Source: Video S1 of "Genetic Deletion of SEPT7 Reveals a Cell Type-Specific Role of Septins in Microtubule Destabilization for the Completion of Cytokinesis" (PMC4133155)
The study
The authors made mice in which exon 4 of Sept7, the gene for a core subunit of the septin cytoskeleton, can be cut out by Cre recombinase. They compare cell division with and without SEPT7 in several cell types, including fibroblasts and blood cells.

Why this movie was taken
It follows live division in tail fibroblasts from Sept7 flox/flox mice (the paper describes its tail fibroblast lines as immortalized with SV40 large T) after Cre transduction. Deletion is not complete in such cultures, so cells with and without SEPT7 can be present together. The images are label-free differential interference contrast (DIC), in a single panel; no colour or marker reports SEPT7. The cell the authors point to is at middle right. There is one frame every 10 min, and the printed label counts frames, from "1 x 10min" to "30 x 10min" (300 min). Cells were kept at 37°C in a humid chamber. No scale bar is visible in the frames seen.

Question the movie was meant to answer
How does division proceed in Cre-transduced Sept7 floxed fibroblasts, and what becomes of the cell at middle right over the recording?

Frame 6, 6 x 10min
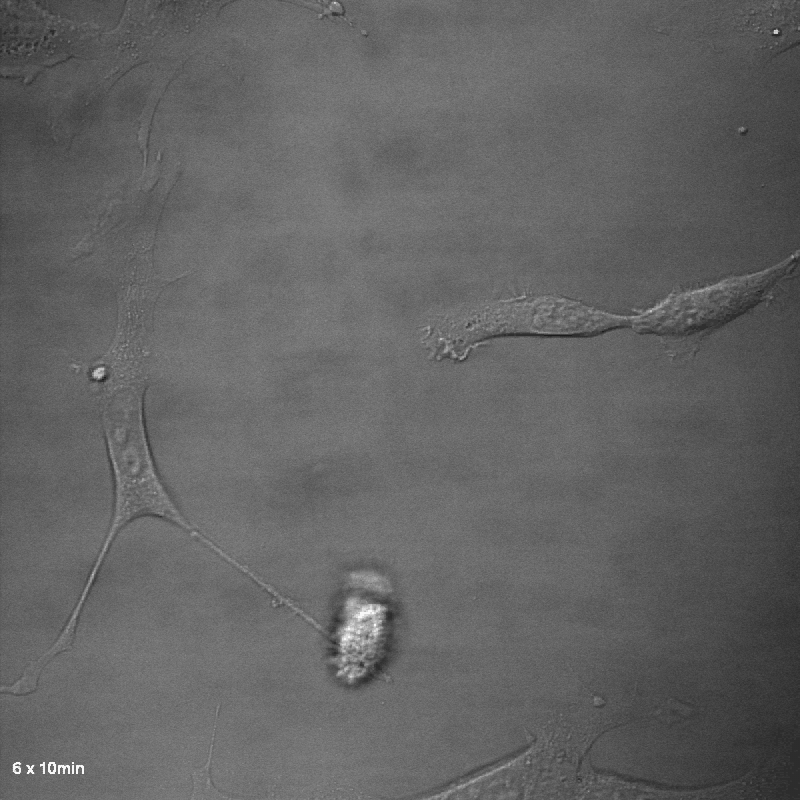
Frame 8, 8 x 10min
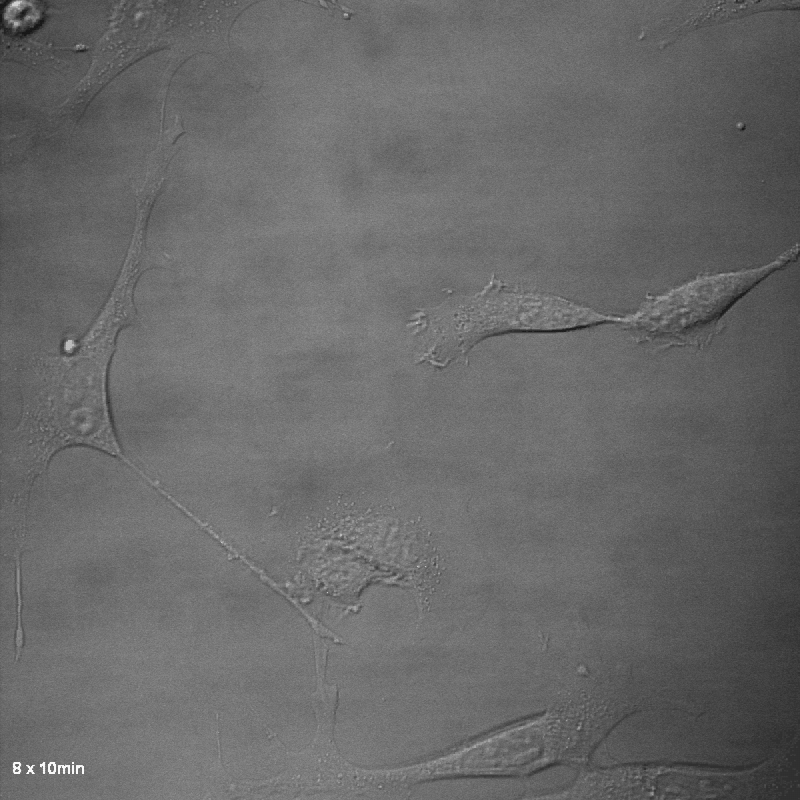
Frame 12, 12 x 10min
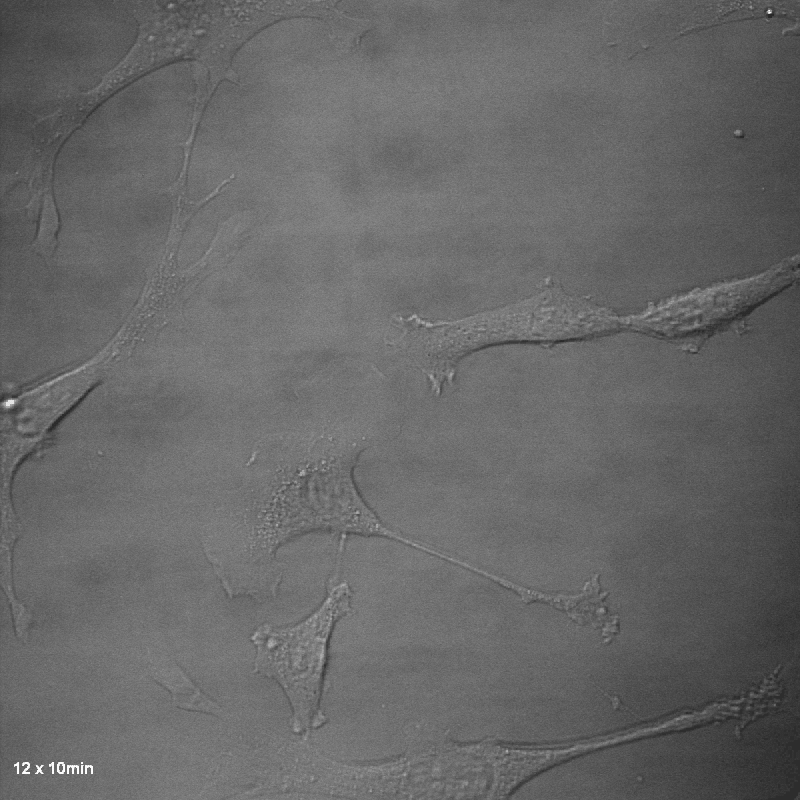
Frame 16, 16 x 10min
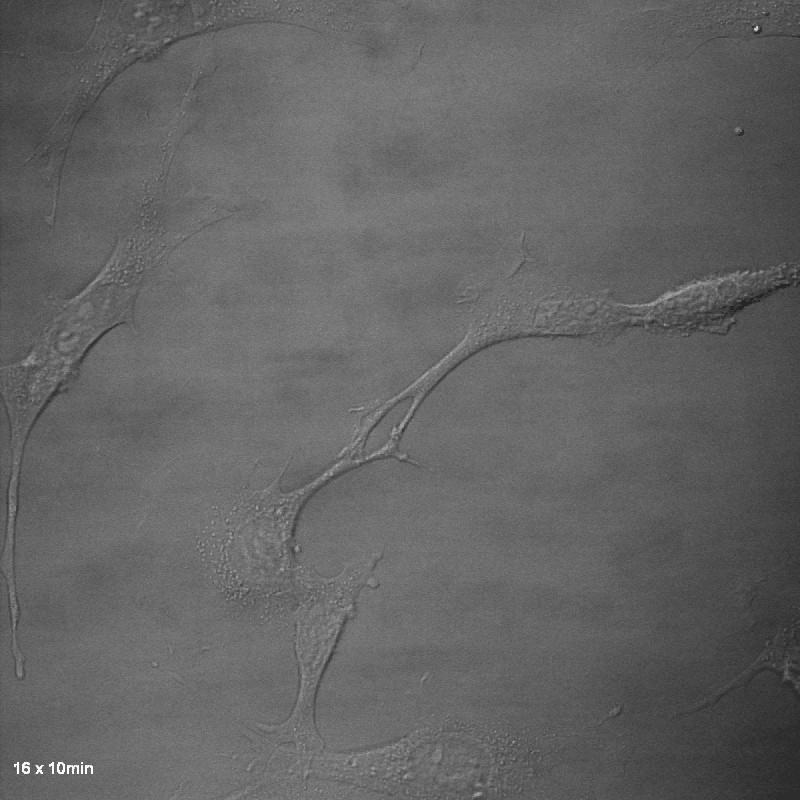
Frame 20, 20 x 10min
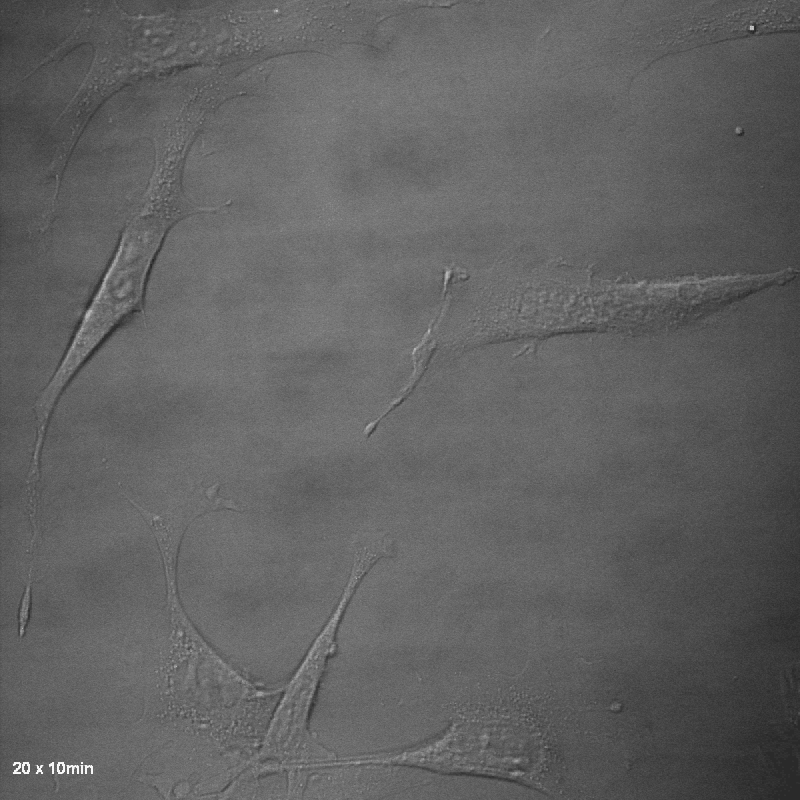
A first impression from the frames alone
Both reopenings of the neck follow loss of the left body's leading front. Frames: the neck is thin at frame 8 while the left body has a broad ruffling fan. It widens at frame 10, when that fan appears reduced to a thin tip. The front returns at 11-12 and the neck thins again at 13. The free front is lost on meeting the upper daughter at 14, and the neck widens to disappearance. So there are two reopenings, and only the second involves contact with another cell; the shared feature is loss of front traction. Inference: traction from the front holds an uncut connection thin, and regression is its default when traction stops. A bridge capped by a compact midbody would not be expected to widen and narrow repeatedly. This is two coincidences in one cell at 10 min sampling.

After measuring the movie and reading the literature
Neck between two joined cells reopens twice
In one pair of joined mouse fibroblasts, the neck between them widened, thinned and widened again before the two bodies merged, mostly widening as the bodies drew together, but in neither case did loss of the spreading front come first.

The claim does not survive as stated: loss of the leading front comes before neck reopening in 0 of 2 reopenings, in the only joined pair of the only movie. What survives is that the neck widens and thins reversibly, and mostly widens when the two bodies draw together.

The movie follows a fibroblast doublet that never separates and ends as one cell with two nuclei. Hand-read widths fall to 8 px at frame 8, rise to 25 at 10-11, fall to 10 at 13 and reach 52 at 20. I read them again from shuffled, shifted and mirrored crops; no value moved by more than 3 px. It was the same reader, so this shows repeatability more than independence. An automatic width finds the same minima but failed on six frames. Drift is excluded by a stationary particle.

The front was tested next. At 8-9 the neck widens while front area and height hold; the front shrinks only at 10. This is the outcome the first reader named as refuting, though at 10 min sampling. At 13-14 the front is not lost but meets and joins the upper daughter, and the neck is wide while that link looks taut at 16-18. Over frames 1-12 the front is smaller when the neck is wider (r about -0.7), but frame-to-frame changes are opposite in only 7 of 11 steps and not significant.

Body distance does better: it changes opposite to the neck in 11 of 15 steps (r=-0.8). Seven of nine tracker settings agree; two, disturbed by tracking jumps, do not. It also misses the onset of the first reopening, where distance rises 2 px. Local spreading beside the neck, where ruffles appear, may account for that but was not measured.

So the best account is an uncut two-lobed cell whose neck follows its shape. Force, midbody and SEPT7 state are untested; the pair is already spread at frame 1, so its mitosis was not seen.

The paper reports the stalled bridge and fusion and shows fixed bridges, not repeated opening. The nearest known case is fibroblasts on soft substrate whose lasting bridges become unstable and fuse; migration pulling old bridges apart, with septin opposing regression, is also known, as is the old proposal that traction thins bridges. Only the reversible width series is left as new. Faster imaging of many doublets with markers and front ablation would decide.

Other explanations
1) Local spreading of cell edge beside the neck. For: ruffles or spikes there at 9, 10, 14, 17, 18 and a flatter left body at 9-10 and 14-15; it would explain widening at 8-9 without approach. Against: a ruffle also sits there at 7 with a neck of 16 px, and the thick rim itself moves at 16-18. Not measured. 20%, may coexist.
2) Failed division regressing by itself, motility coincident. For: the trend from 13 to 20 is nearly all upward. Against: re-thinning from 25 to 10 px at 11-13. 15%.
3) Two separate cells overlapping or fusing. For: this pair is already spread at frame 1 and no rounding, furrow or midbody is seen. Against: continuous rims across the neck at 8 and 13, then one outline with two nuclei. 6%.
4) Artefact. Lobe distance is unaffected by drift; a particle at the right edge stays near (130,738) in frames 3-30; brightness changes smoothly. Focus could add a few px, not 8 to 25. 4%.

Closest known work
Nearest: PMC4571092 (opened). Dermal fibroblasts on soft substrate keep bridges for long, which become unstable so that the daughters fuse; on stiff substrate they separate. Same: failed separation by bridge regression, and a suggested role of traction. Differs: no septin loss and, in the passages read, no repeated opening or link to one front.
PMC5823655 (opened): re-adhered fibroblasts pull an old midbody-less bridge apart by migration; septin is proposed to prevent regression. Differs: ends in rupture.
PMC6702736 (opened): loss of the SEPT7 ring goes with regression to binucleate cells after re-adhesion. Differs: detached cells, no width series.
PMC9730121 (opened, review): traction was proposed to thin bridges (Burton and Taylor 1997); profilin-1-null chondrocytes have low traction, unstable bridges and binucleation.
PMC3909275 (opened): septins in bridge elongation; no reopening in the passages found.
Left as new: only the reversible width series in one pair. No match in searches of open papers' titles and abstracts.

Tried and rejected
Automatic neck masks broke on low-contrast necks and were dropped; the first texture mask was too loose. Front leading or lagging the neck by one frame: r=-0.43 and -0.45, both weaker than zero lag, so no direction. Step changes of front and neck: not significant. Front area at 13-14 misses the thin sheet and was excluded, so the front correlation covers only the first reopening. Three of three trackers started at frame 8 jumped by 28-30 px, as did the largest template from frames 12 and 16. Drift rejected.

